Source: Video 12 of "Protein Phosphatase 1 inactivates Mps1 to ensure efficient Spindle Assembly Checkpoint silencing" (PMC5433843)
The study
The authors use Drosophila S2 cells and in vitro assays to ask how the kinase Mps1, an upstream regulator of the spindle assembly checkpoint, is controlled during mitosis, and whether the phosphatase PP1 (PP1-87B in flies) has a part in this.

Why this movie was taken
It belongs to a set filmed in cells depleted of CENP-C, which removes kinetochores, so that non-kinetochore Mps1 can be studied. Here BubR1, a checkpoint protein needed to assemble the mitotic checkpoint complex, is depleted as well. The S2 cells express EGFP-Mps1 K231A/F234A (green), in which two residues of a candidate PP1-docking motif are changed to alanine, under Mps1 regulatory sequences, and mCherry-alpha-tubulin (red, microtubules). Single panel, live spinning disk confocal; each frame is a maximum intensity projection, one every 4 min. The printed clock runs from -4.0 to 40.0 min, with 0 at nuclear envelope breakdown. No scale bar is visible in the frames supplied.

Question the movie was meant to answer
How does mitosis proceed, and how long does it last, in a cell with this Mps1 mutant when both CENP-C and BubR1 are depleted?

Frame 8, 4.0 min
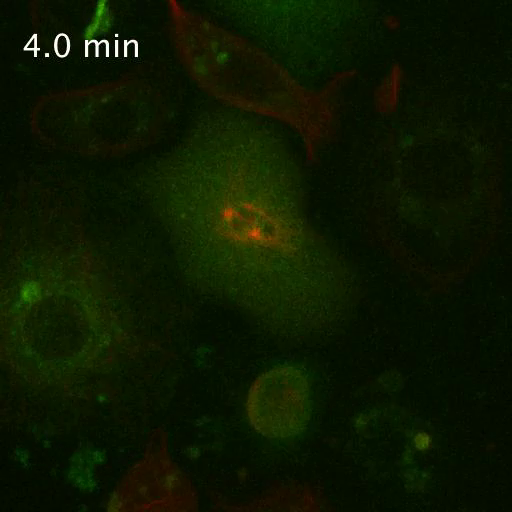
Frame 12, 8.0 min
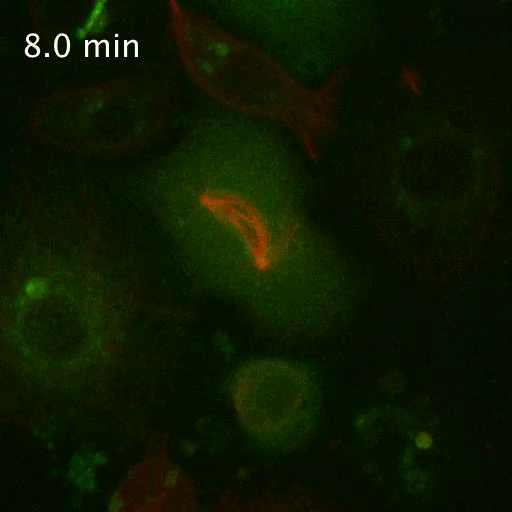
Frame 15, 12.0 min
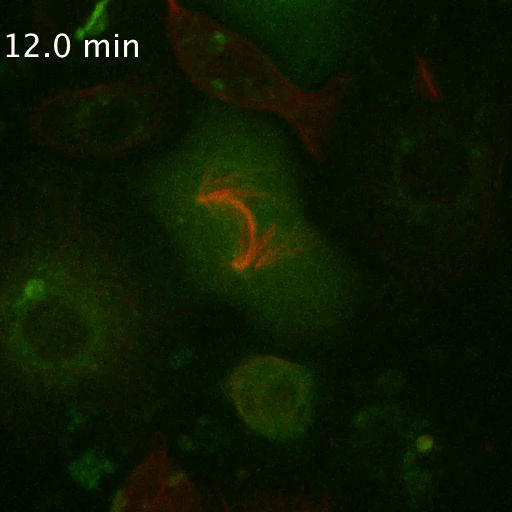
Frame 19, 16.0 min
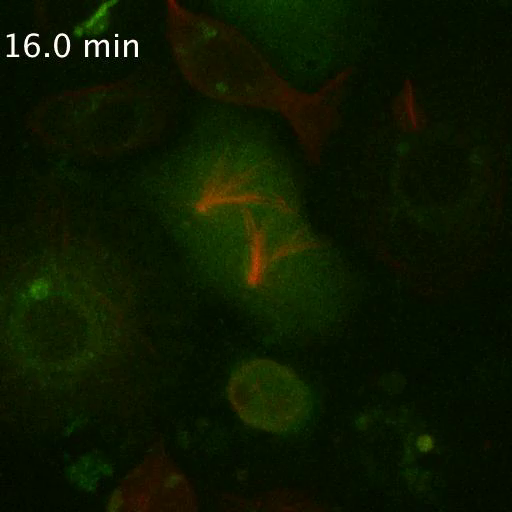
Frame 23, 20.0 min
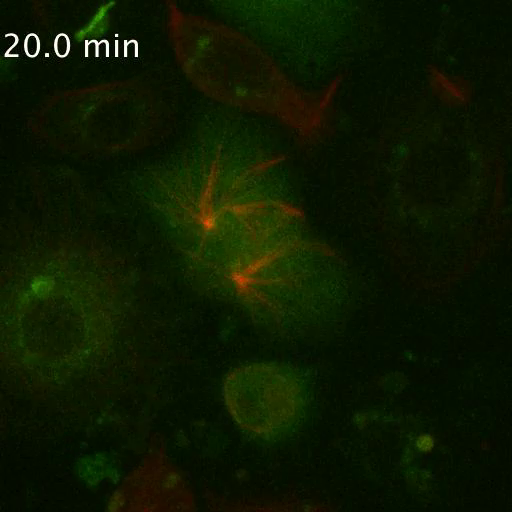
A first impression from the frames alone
Bowed spindle collapses into one cable, then parts into two half-spindles that each stay anchored at a pole. Frames show a multi-bundle bowed spindle (8 min) become a single C-shaped cable (12 min), then two straighter bundles frayed at their inner ends with at most a thin strand between them (16 min). The poles separate only modestly, so this is not ordinary anaphase B with a persistent midzone. Inference: without kinetochore fibres to resist or BubR1 to hold back anaphase, sliding may exhaust the antiparallel overlap before crosslinkers stabilise it. Alternatives are cable breakage, cortical pulling, or one half leaving the plane of its partner. Similar early bowing in the Video 13 cell but not the Video 10 cell points to early anaphase-like sliding rather than kinetochore loss alone.

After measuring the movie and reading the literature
Bowed fly spindle folds and thins at anaphase
In the one filmed fly cell lacking both CENP-C (needed for kinetochores) and BubR1, the spindle's outline lengthened into a bow and then became two straight arms meeting at a weak, right-angled joint when anaphase began; one of three other CENP-C-depleted cells, with BubR1 not depleted, showed a similar shape that later rejoined, and the cause is untested.

What cannot be tested comes first. The movie shows tubulin only, as a projection, every 4 min, in one double-depleted cell. Overlap, depth and chromatin are not visible, so no cause is shown.

A spindle pushes its poles apart by sliding oppositely oriented microtubules, and at anaphase a crosslinked midzone normally keeps its halves joined. The reader saw a bow become one cable and then two half-spindles, and proposed that overlap runs out when kinetochore fibres and BubR1 are missing.

The shapes are real in this cell (1 of 1): a multi-bundle bow, a C-shaped cable with side bundles, then two straight arms at about a right angle. Between 8 and 16 min the projected tubulin path grows from 90 to 115 px while the chord goes only from 82 to 87 px; the increase survives 192 re-measurements per frame. The joint falls to 0.48 of the path median. The parting is incomplete: a strand well above background still reaches the upper arm. The poles close to 19 px by 24 min and two nuclei reappear.

The other movies weaken the causal story. Of three CENP-C-depleted cells not depleted of BubR1, one (Video 13) bows and shows two arms, before its labelled anaphase, then has continuous bundles again. Its condition keeps strong BubR1 on the western blot. Its projected path shrinks from 139 to 104 px between bow and arms, opposite to the main cell. So neither BubR1 loss, nor anaphase, nor preceding lengthening is needed for a two-armed look in projection. Video 10 keeps midzone bundles that come away from the poles, and Video 11 becomes multipolar. The single BubR1-depleted cell with kinetochores keeps a continuous midzone and divides.

My leading reading, at about 40%, is bowing under internal lengthening followed by thinning of the overlap around anaphase onset. A three-dimensional or transient rearrangement is nearly as likely (35%). A midzone marker in full z-stacks, over many cells with and without BubR1, would decide.

Figure 5C prints this cell and marks 16 min as anaphase onset; Figure 5D plots timing only. The passages I read do not describe the shape. The nearest opened paper reports worm meiotic spindles that bend into a U or break in the middle without Eg5 and PRC1; fission yeast spindles collapse when overlap is lost. What is left as new is a similar look in one mitotic fly cell lacking CENP-C and BubR1, which is of modest interest.

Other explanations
(1) Projection of a spindle bent in z, or a transient rearrangement with overlap kept: 35%. For: Video 13's arms rejoin and its projected path shrinks. Against, for the main cell: stacks are stated to cover the whole cell, and the upper arm overshoots a roughly 90 deg joint, which foreshortening one C does not easily give. Untested: needs the z-stack.
(2) Aster and central-spindle remodelling at mitotic exit replacing the old cable: 18%. For: 16 min is labelled anaphase onset, bundles radiate from the poles at 20 min, nuclei are back by 24 min. Against: Videos 10 and 9 keep midzone bundles at the matching stage, one cell each.
(3) Mechanical snapping or cortical pulling: 6%. Recoil cannot be resolved at 4 min intervals; the chord rises only 6%, then falls.
(4) Display, splice or compression artefact: 1%. Real frames differ independently and are unsaturated in the spindle.

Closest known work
Nearest: PMC10775986 (passages opened). C. elegans meiotic spindles lacking BMK-1/Eg5 with SPD-1/PRC1 (or KLP-19) bend into a U or break in the middle in anaphase B; the bending is reduced by myosin depletion. Same: bend plus loss of mid-spindle integrity. Different: worm meiosis, crosslinkers and motors removed. What would be left as new: the same look in one mitotic fly cell lacking CENP-C and BubR1.
PMC9018073 (passages opened): fission yeast; sliding reduces overlap and ase1-delete spindles collapse. Same: proposed overlap loss and collapse. Different: organism and perturbation.
PMC5433843 (passages, Fig. 5 and its supplement opened): same cell printed, shape not discussed in what I read.
PMC1894651 (passages opened): S2 feo RNAi, late central-spindle disorganisation; no early parting in the passages.
PMC3080273 (passages opened): S2 anaphase B turnover; no passages on bending returned.
PMC6003134 (passages opened): central microtubule bundles in normal S2 anaphase and telophase.
PMC9701229 (not opened, abstract only): kinetochores and chromosomes drive bundling of overlap microtubules, human cells.

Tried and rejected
Full separation at 16 min: rejected, a strand reaches the upper arm.
BubR1 loss as the required cause: rejected by Video 13.
Path minimum as a stand-alone parting test: rejected, because Video 10 frames 19 and 34 give 0.45 and 0.33 for routes across a multi-bundle spindle or between pole and midzone, as low as the main cell's 0.48; it counts only with the images.
First path lengths for Video 13's bow: rejected, the route cut the chord; re-measured through a waypoint on the bow, where the minimum ratio is unstable (0.25-0.85) but the length is usable.
EGFP-Mps1 exclusion as a chromatin marker at 12-20 min: no usable contrast until 24 min.
No micron conversion was made.

